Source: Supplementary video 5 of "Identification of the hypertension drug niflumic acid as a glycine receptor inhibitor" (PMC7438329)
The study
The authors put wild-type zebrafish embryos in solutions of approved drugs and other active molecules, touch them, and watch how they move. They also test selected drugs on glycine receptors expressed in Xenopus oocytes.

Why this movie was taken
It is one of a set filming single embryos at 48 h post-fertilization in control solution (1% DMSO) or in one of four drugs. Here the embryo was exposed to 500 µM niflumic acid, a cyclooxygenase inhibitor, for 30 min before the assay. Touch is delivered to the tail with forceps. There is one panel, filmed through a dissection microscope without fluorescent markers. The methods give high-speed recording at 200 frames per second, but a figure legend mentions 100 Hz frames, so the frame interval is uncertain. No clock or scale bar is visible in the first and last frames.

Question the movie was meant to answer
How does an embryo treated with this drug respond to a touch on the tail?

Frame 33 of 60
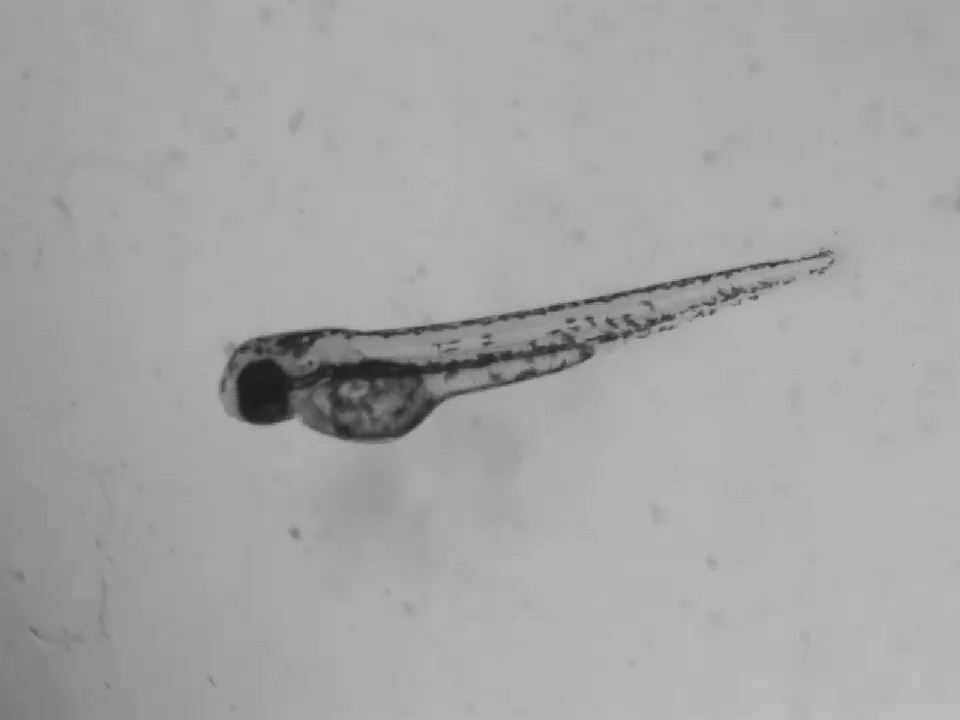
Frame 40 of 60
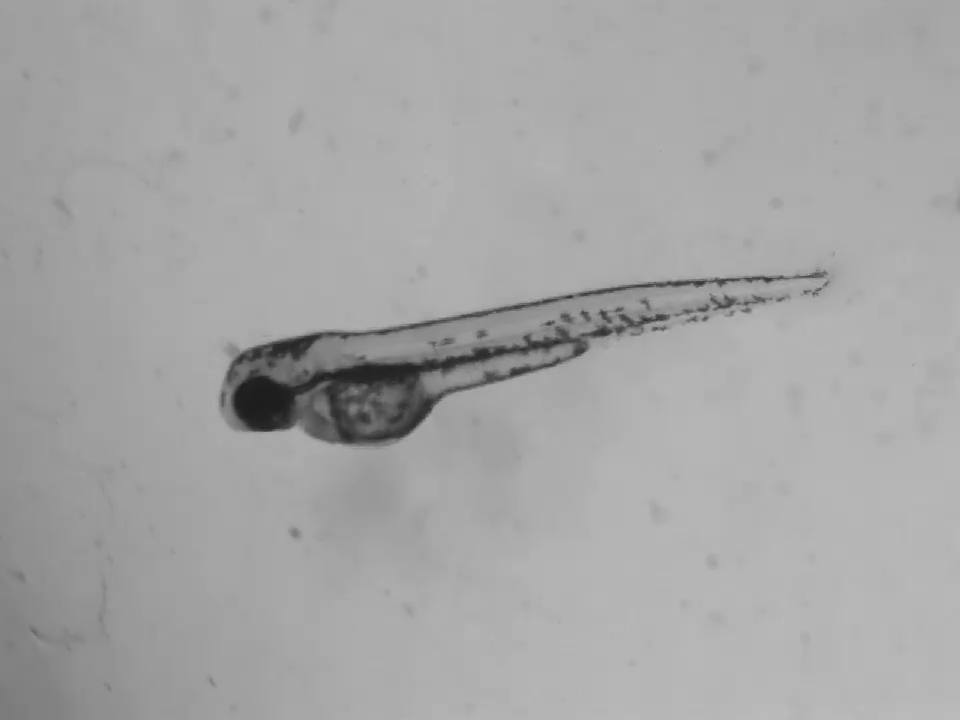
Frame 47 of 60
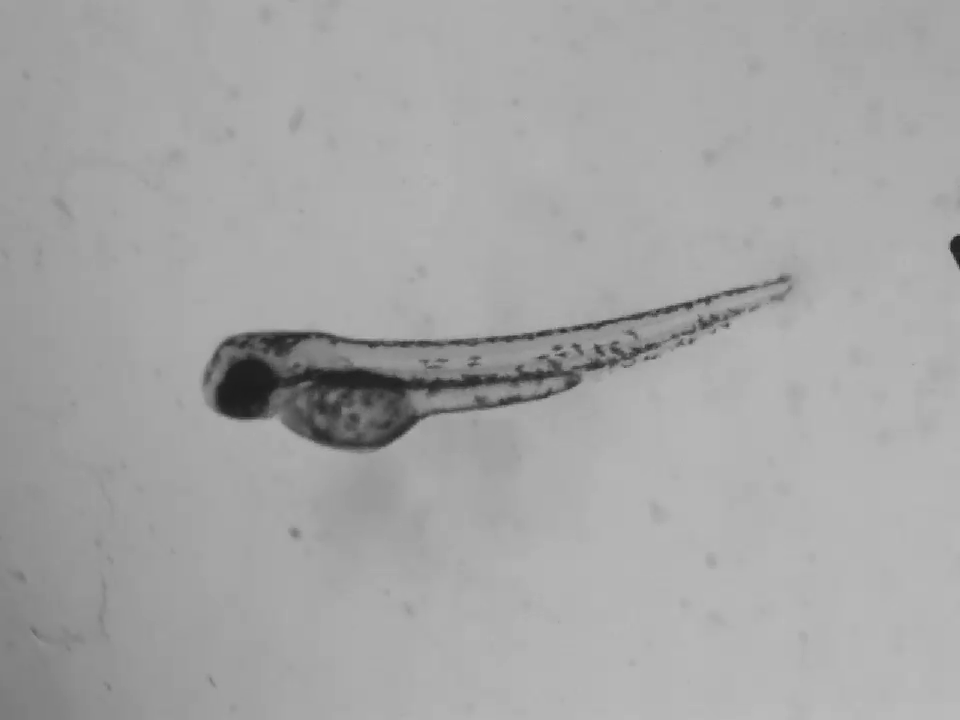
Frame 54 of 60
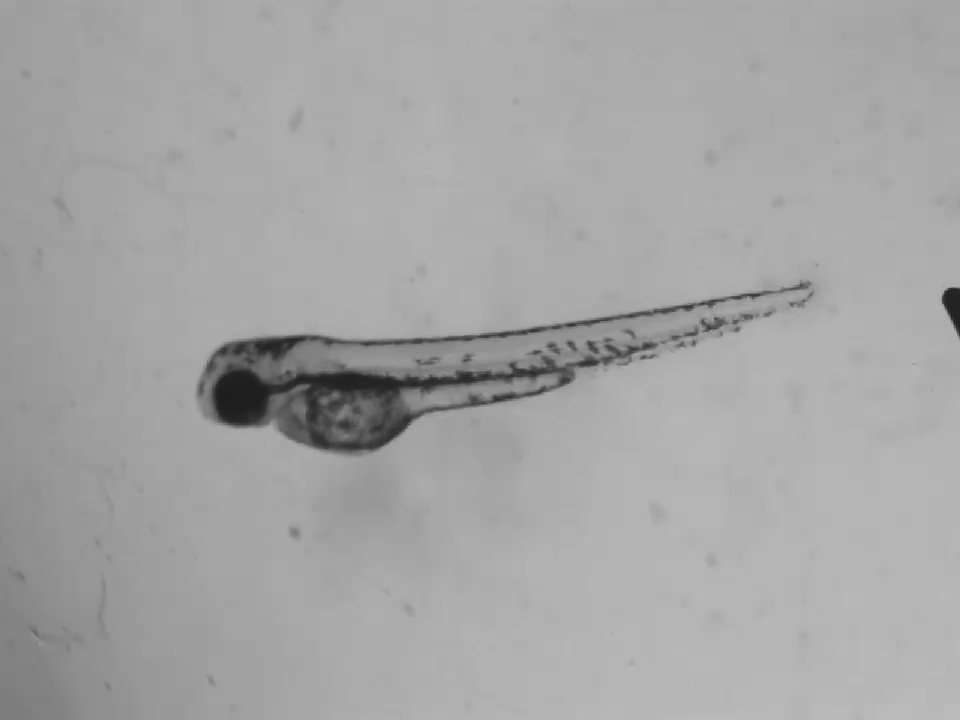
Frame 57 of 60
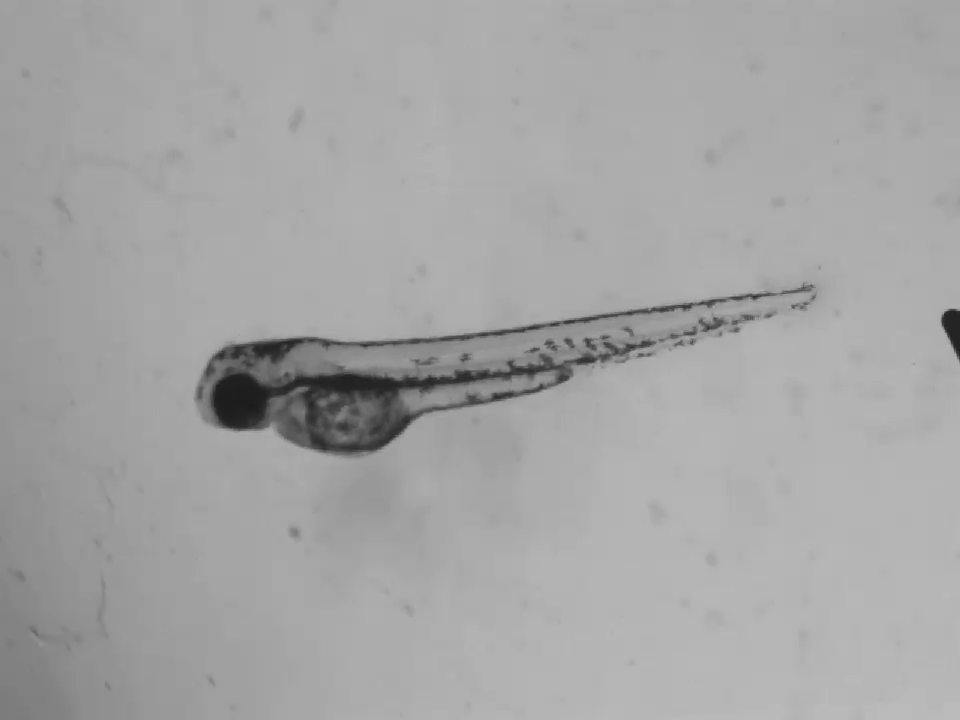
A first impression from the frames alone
A second, slow, tailward-travelling movement begins over 20 frames after contact. Frames: after near stillness, the body rolls, the back arches, the roll reverses and the back hollows. Foreshortening then passes from mid-trunk to tail and the tail draws headward before extending again. Forceps are out of view at onset and appear at the edge near frame 42. Inference: it resembles a single slow, poorly sustained swim cycle, or a spontaneous coil, and is not explained by a simple model of one bilateral twitch followed by silence. It could be a delayed network response to touch, a spontaneous event, or a reaction to water moved by forceps outside the field.

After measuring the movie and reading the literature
A second, tail-travelling wave after the touch twitch
In the one niflumic acid embryo filmed, about two dozen video frames after a touch made it twitch and shorten, it made one slow body wave running from trunk to tail without swimming away; two of the three embryos in other drugs also moved again, but not clearly in this way.

What is missing comes first. There is one niflumic acid embryo and one late event. No untouched, paralysed or electrically recorded embryo exists in the set, so neither the cause nor the mechanism can be tested.

The reader's observation is right. After tail contact at about frames 10-12 the embryo shortens from 650 to 615 px, then lies nearly still: over transitions 26-33 no segment moves faster than 1.5 px/frame, although the eye outline drifts slightly. From frames 35-37 the head rolls, the back arches by frame 40 and hollows by frame 46, and the tail tip draws headward from x=842 to 795 by frame 48 before extending again. Peak speed is 10.6 px/frame. Background shift never exceeds 0.35 px; a compression jump falls at frame 48/49, after the wave.

The tailward travel can be measured. Peak downward motion passes from frame 42.5 at 35% of body length to 46.1 near the tail end (r=0.99 over seven neighbouring, not independent, segments). A weaker opposite half-wave about five frames earlier also runs tailward (r=0.95), though its first two segments are simultaneous. The front of the body rocks the other way, so the motion is part standing, part travelling. The DMSO embryo swings its tail from side to side in about two frames, though it is undersampled; the wave here is roughly 2.5 times slower. If control swimming is near 30 Hz, the frames are nearer 100 than 200 Hz, an inference.

Two of three other drug embryos also move again, after different gaps. None shows a clear tailward wave: strychnine and nifedipine are near-simultaneous or headward, picrotoxin is ambiguous. I therefore claim neither that the wave belongs to this drug nor that it does not.

The forceps return at frame 42, as the larger half-wave starts. The head roll came earlier and the wave starts in the trunk, so simple pushing by water is unlikely; an unseen stimulus is not excluded. In strychnine the forceps had only just left, so that movie does not help here.

I conclude that this is probably an active, slow, single swim-like wave (80-85%). Whether touch or spontaneous activity caused it is open. Bend and contraction cannot be separated in one view.

The paper's text, Figure 1 and legends report shrinkage and, in a first screen, 'weird contraction' for this drug, not this second event. The nearest opened work is the glra1 'hitch' mutant, which jerks, pauses and bends once. Preserved tailward order sits awkwardly with strychnine recordings showing weakened rostrocaudal coordination. The original bandoneon paper could not be opened. I rate it a new instance of a known kind.

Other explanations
(1) Spontaneous movement unrelated to touch, about 30-35%: for, gaps differ between embryos (about 13 frames strychnine, 23 here, about 40 picrotoxin, contact judged by eye); against, nothing moves in about 10 pre-touch frames, too few for a base rate. Untested. (2) Passive relaxation and righting of the body, about 10%: for, outline length at frame 60 and at frame 36 is similar and nifedipine shows a near-simultaneous unbending (slope -0.8, r -0.41), though that this is relaxation is itself unverified; against, here the body shortens further and reverses bend. (3) Forceps outside the field: purely passive water motion about 5%, or water motion as a fresh stimulus about 10%: for, forceps re-enter at frame 42 on the tail side, just as the larger half-wave starts, and had turned back unseen; against, head roll at 35-37 precedes their return and the wave starts in the trunk, away from them. Water flow was not measured. Strychnine does not exclude this rival: its forceps are still at the image edge at frame 25, about two frames before its second movement; picrotoxin argues better, with no forceps in the viewed frames 24-117. (4) Stage shift, splice or compression artefact, under 2%.

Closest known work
Nearest opened: PMC6497278 (passages): glra1 knockout 'hitch' larvae at 7 dpf bend the trunk, jerk the tail, pause, and often bend the tail once but fail to escape. Same: interrupted, unsuccessful movement after touch with reduced glycine signalling. Different: mutant, 7 dpf, no initial shortening then silent gap. PMC4183566 (passages): strychnine in spinalized larvae weakens rostrocaudal and side-to-side coordination but spares episodes. Same: motor episodes survive. Different: fictive, NMDA-driven; it predicts poorer tailward order, which goes against my reading if niflumic acid acts like strychnine. PMC4925712 (review, passages): bandoneon bilateral contraction after touch, arrhythmic shocked mutants, 30 Hz swimming at 36 hpf; no delayed slow wave in the passages. PMC11282723 (passages): gephyrinb mutants, normal coiling and touch response; not the same. PMC1149420 (original bandoneon paper): not in the open collection, so it may contain this behaviour. Left as new: the timing and measured tailward order of one late event in one niflumic acid embryo.

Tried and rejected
Stage drift, splices and compression jumps as the cause. A first full-size optical-flow run returned nothing and was replaced by a smaller one. Tail focus: sharpness falls from about 19 to 17 at frames 46-51 and the tail fin looks blurred, suggestive of movement out of plane but too small to settle it. A fixed post-touch delay: not supported across drugs. 'Only in niflumic acid': not claimed, since picrotoxin is ambiguous (4.6 frames per body length, r 0.83, resting on one late segment) and each drug has one embryo. Strychnine runs near-simultaneously (slope -0.6, r -0.55), then headward (-4.9, r -0.85), but its mask ends jump at frames 28-33 and the picrotoxin mask ends jump too, so these timings are approximate. The same segment ranges were not used in every movie. Wild-type wave speed was not measured because the fish leaves the field; control tail values at frames 11-12 include the forceps. Earlier wording dropped: 'attenuated' wave (the larger half-wave grows towards the tail) and 'no forceps in view' for strychnine. PubMed Central searches returned no account of this two-phase response; absence there is weak evidence. The 40-call limit left no call for further tests.

